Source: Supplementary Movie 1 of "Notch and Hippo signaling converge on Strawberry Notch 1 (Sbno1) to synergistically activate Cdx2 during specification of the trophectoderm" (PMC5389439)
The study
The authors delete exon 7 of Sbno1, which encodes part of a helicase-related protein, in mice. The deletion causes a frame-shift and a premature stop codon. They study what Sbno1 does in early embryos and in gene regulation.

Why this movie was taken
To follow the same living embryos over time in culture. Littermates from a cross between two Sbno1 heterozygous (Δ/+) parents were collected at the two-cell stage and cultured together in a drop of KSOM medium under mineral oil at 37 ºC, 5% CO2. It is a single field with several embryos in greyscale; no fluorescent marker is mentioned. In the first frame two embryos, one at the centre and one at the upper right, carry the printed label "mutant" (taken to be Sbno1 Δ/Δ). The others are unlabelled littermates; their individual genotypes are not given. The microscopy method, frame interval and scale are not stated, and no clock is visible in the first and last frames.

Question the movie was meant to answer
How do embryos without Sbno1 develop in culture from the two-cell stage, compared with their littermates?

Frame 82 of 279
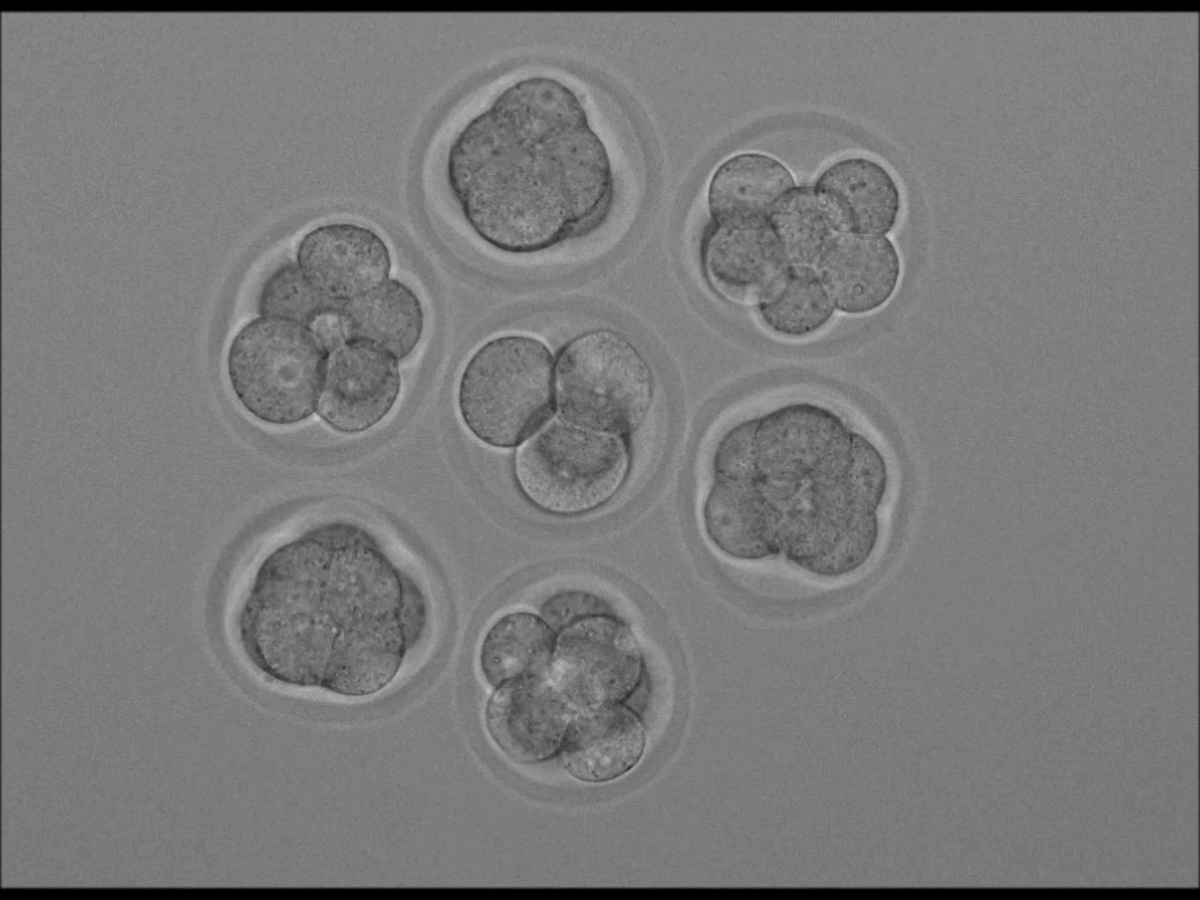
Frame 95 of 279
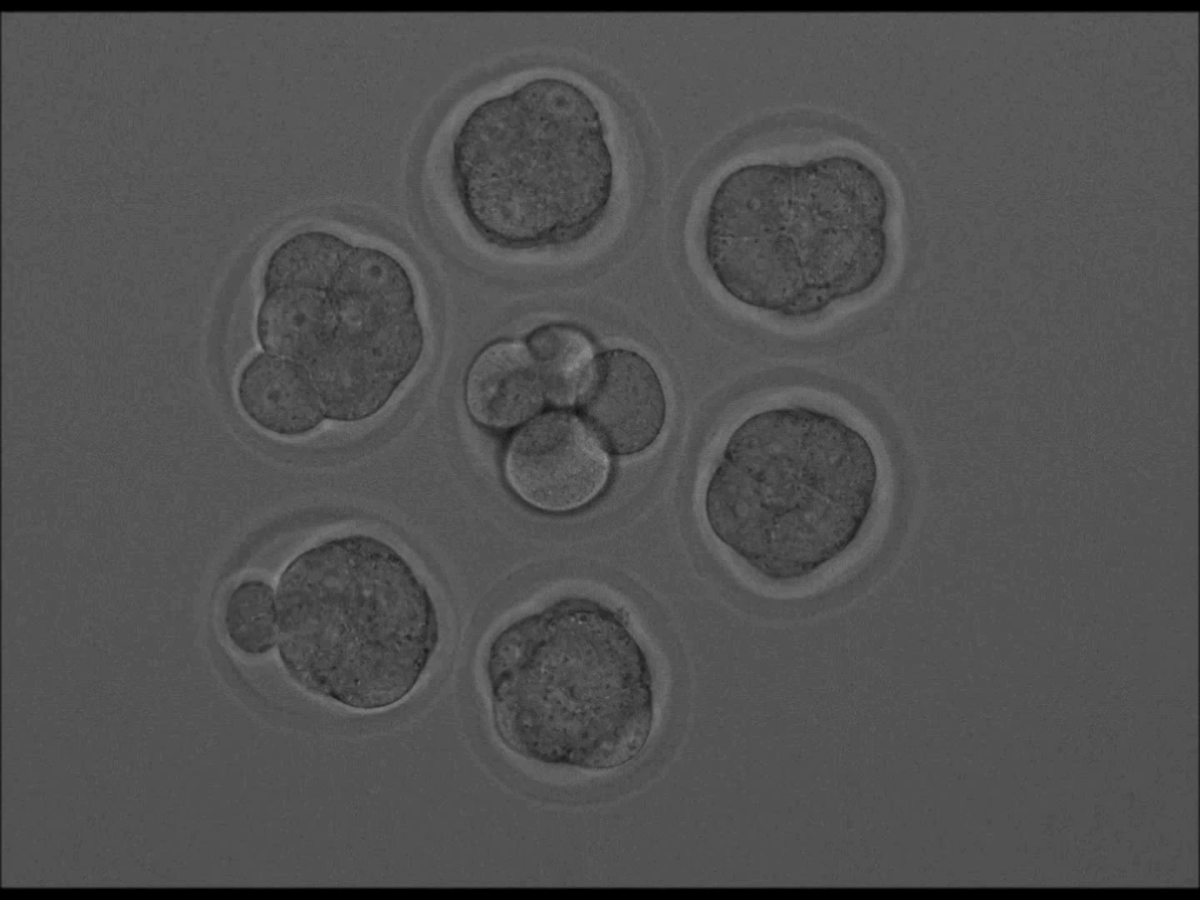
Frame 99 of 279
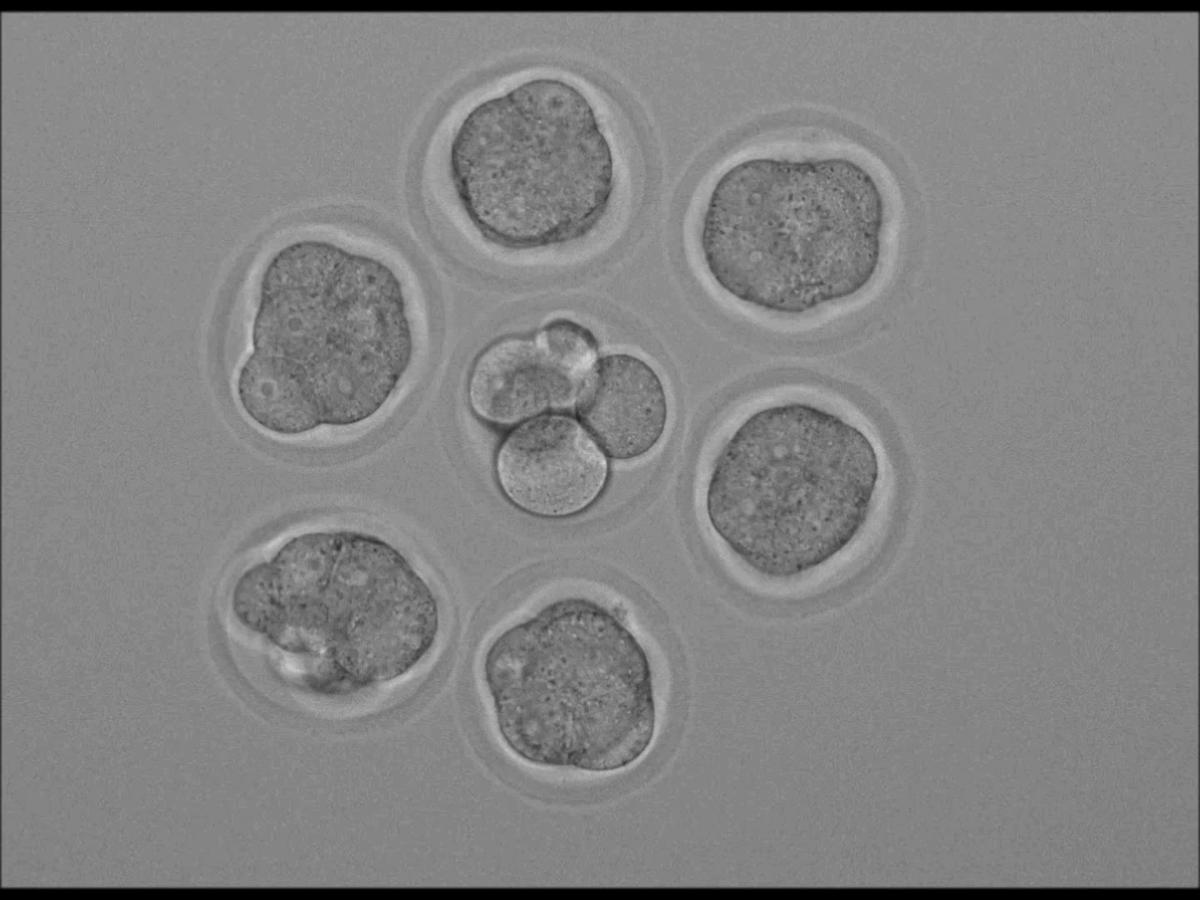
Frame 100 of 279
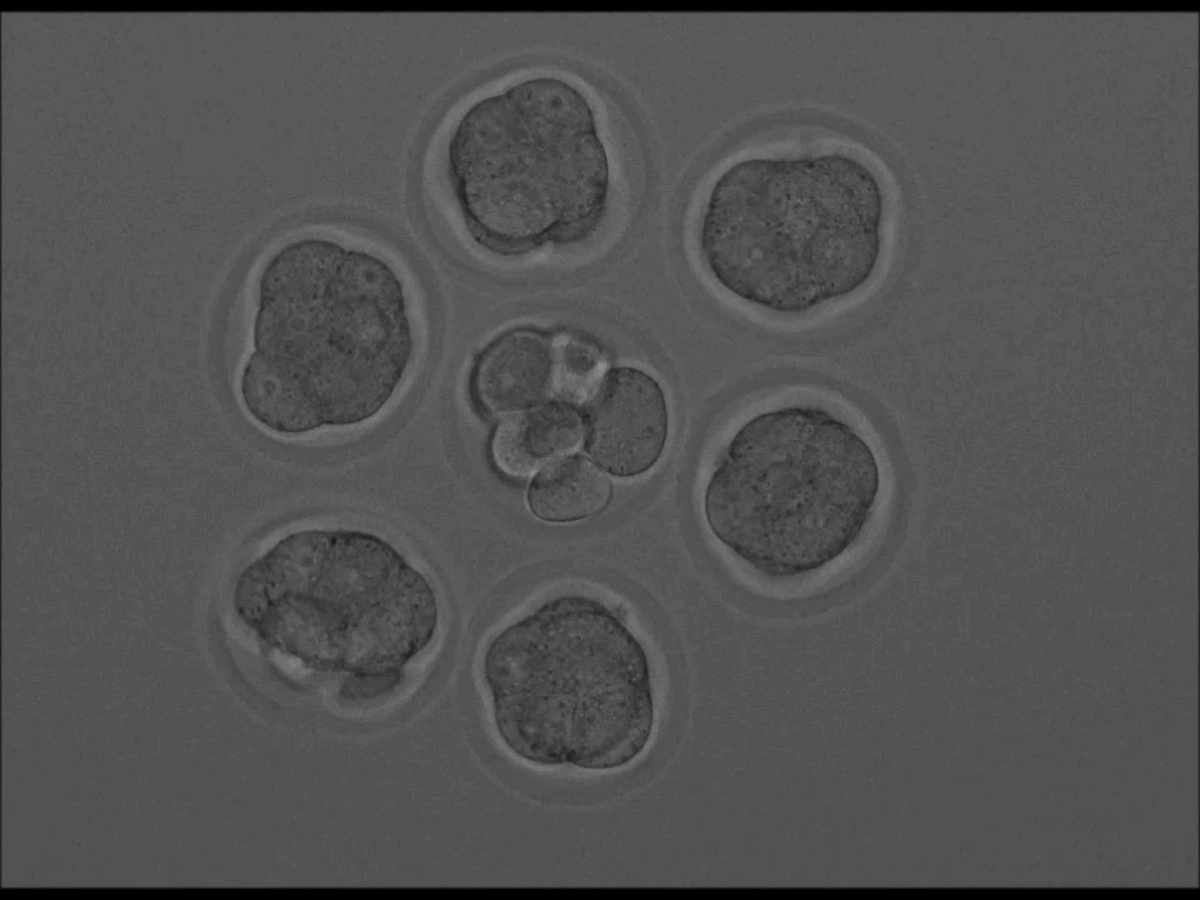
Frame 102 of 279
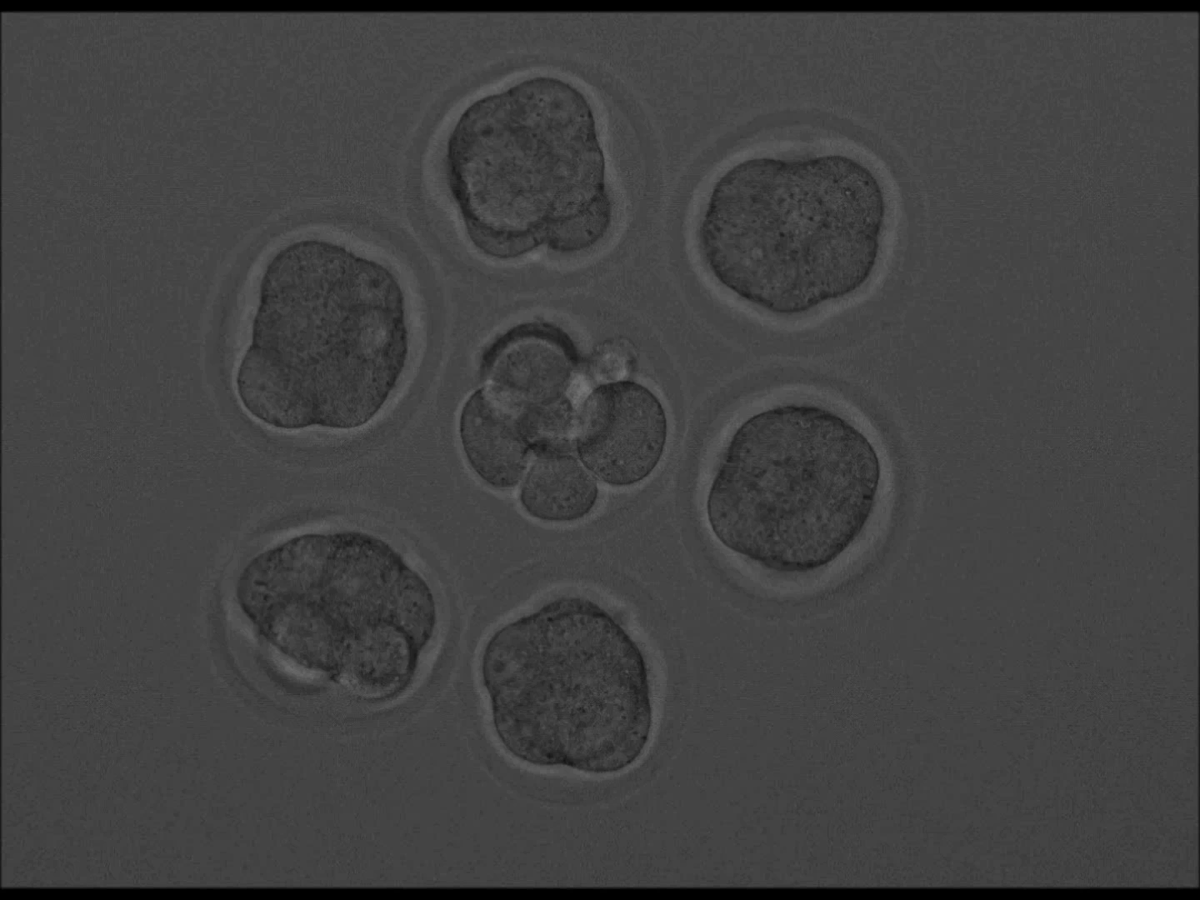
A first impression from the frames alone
Successive cells in one mutant spend longer and longer without nucleolar bodies before dividing, suggesting slow or checkpoint-held mitosis. Frames and notes: the upper-left cell lost its ring-like nucleolar body at about 82 and split at about 88. The lower cell still had one at 87, lacked it by 90 and was divided by 100. The right cell lost its body at about 85 and, by the notes, split only near 104. These waits are roughly 6, 10 and 20 frames, against three to five in littermate cells followed. The upper-right mutant's uppermost cell took only about three (69 to 72). At second cleavage the central mutant's cells were not obviously outside the littermate range. Established knowledge: nucleoli disassemble around nuclear envelope breakdown, and preimplantation checkpoints are weak, so a long hold would be notable. Inference: depletion of a helicase-related protein could leave replication or spindle problems that surface in mitosis. An out-of-focus nucleus could mimic the longest wait.

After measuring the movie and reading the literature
One mutant embryo's cells linger before third division
In one of two embryos lacking Sbno1, two of three scorable cells went about 10 and 19 frames without a visible nucleolus before splitting, against 2 to 4 in six littermate cells, which suggests long divisions in that one embryo, but the second mutant divided promptly, so the film cannot tie the delay to the gene or to a checkpoint.

What cannot be tested comes first. There is no DNA marker, no second movie and only two labelled mutants, and the second mutant does not show the effect (0 of 2 scorable cells). The claim kept is narrow: in one Sbno1 mutant, 2 of 3 scorable cells probably had long third mitoses.

Nucleoli dissolve at about the time the nuclear envelope breaks down (established knowledge), so their loss roughly marks mitotic entry and the cleft marks exit. In the central mutant the upper-left cell loses its ring at 82 and splits at 88; the lower cell at 90 and 100; the right cell at 85 and 104. That is 6, 10 and 19 frames. Six cells in four littermates took 2-4; a seventh reads up to 8 but is partly out of focus. Six is therefore at most marginal. 'Longer and longer' appears only when cells are sorted by division; sorted by nucleolus loss the waits are 6, 19, 10.

The 19-frame wait was retested, because my first discs were misplaced. With corrected discs the right cell's blob signal is 0.025-0.048 through frames 86-102. Four cells just before division gave 0.025-0.073, and seven interphase cells gave 0.078-0.173. This favours a real absence. Yet the discs are smaller after 90, part of the cell is covered, and both long waits begin as the embryo moves. At an inferred 15 minutes per frame the wait approaches five hours, against 57-80 minutes published for normal second mitosis.

The gene link is weak. Unlabelled embryos with a cell at eight frames became blastocysts. Both mutants may share a longer four-cell interphase (few cells, lineages inferred), which would fit the delay the authors report at E2.5.

The paper reports slowing, fewer phospho-H3 cells at E3.5 and arrest after the 16-cell stage; I found no timing of mitosis in it. Fewer phospho-H3 cells argues against lasting mitotic arrest at that later stage. Metaphase plates in two of three mutants in Supplementary Fig. 5 look tempting, but dividing heterozygotes also show mitotic figures. Checkpoint control of cleavage mitosis is known; I found no report of delayed mitosis for Sbno1.

Seen: two unusually long nucleolus-free waits. Inferred: mitosis. Untested: cause. Chromosome-labelled imaging of genotyped litters would decide it.

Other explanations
1. Nucleus hidden or out of plane, so waits are overestimated (about 25% as the main account of the 19-frame wait). For: single plane, movement at onset, part of the cell covered, some defocused interphase littermate cells show no clear nucleolus. Against: clean absence 86-90 and a check.
2. Ordinary variation or ill health of one slow embryo, unrelated to Sbno1 (about 50%; compatible with the best explanation). For: second mutant normal; unlabelled embryos with a cell at 8 frames (left at second cleavage; bottom at third, uncertain) became blastocysts. Against: both mutants seem to have a longer four-cell interphase (about 47-52 frames against 37-44; few cells, lineages inferred).
3. Sbno1 loss causes a spindle-checkpoint or damage-dependent hold (about 12%). For: long waits in an embryo that later collapses; Sbno1 binds FACT. Against: 0 of 2 cells in the second mutant; phospho-H3 is reduced to about 20% in E3.5 mutants; plates in Supplementary Fig. 5 look aligned and dividing controls also show mitotic figures.
4. Mitotic exit without cytokinesis, then a second mitosis (about 3%): the interval is short and only one split is seen.

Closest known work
Nearest opened: PMC3123354, read in part. Same: the spindle checkpoint times anaphase in cleavage-stage mouse embryos (about 90 min after envelope breakdown) and nocodazole holds it. Differs: first cleavage, direct checkpoint manipulation, no Sbno1. Left as new: only the possible long third-cleavage mitoses in one Sbno1 mutant embryo.
PMC5389439 (source, opened): same embryos; slowing and reduced phospho-H3, no mitotic length.
PMC5575289 (opened in part): normal second mitosis 57-80 min, used for calibration.
PMC5563281 (opened in part): Aurora B/C levels change two- to four-cell mitosis length.
PMC7527741 (opened in part): Wwc2 loss gives division defects in mouse embryos.
PMC12289961 (opened in part): Sbno1 loss raises DNA damage in postmitotic neurons.
PMC3329427 (abstract only): cloned mouse embryos have extended, inconstant second and third cell cycles.
PMC4911930 (abstract only): FACT binds CENP-T/W; an untested link.

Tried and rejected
- Spliced or repeated frames: none near the event.
- First automated detector and first averaging: right-cell discs were off-centre and caught edges; replaced by a check.
- Centre variation as a statistic: does not separate nucleolated from nucleolus-free cells.
- The bottom embryo's right cell as a clean control: edge overlap leaves its 8 frames unresolved.
- Abnormal cytokinesis at 93-102: overlapping cells and a small bright body, possibly a polar body or fragment; not claimed.
- Supplementary Fig. 5 plates as independent support: controls below 16 cells also show mitotic figures.

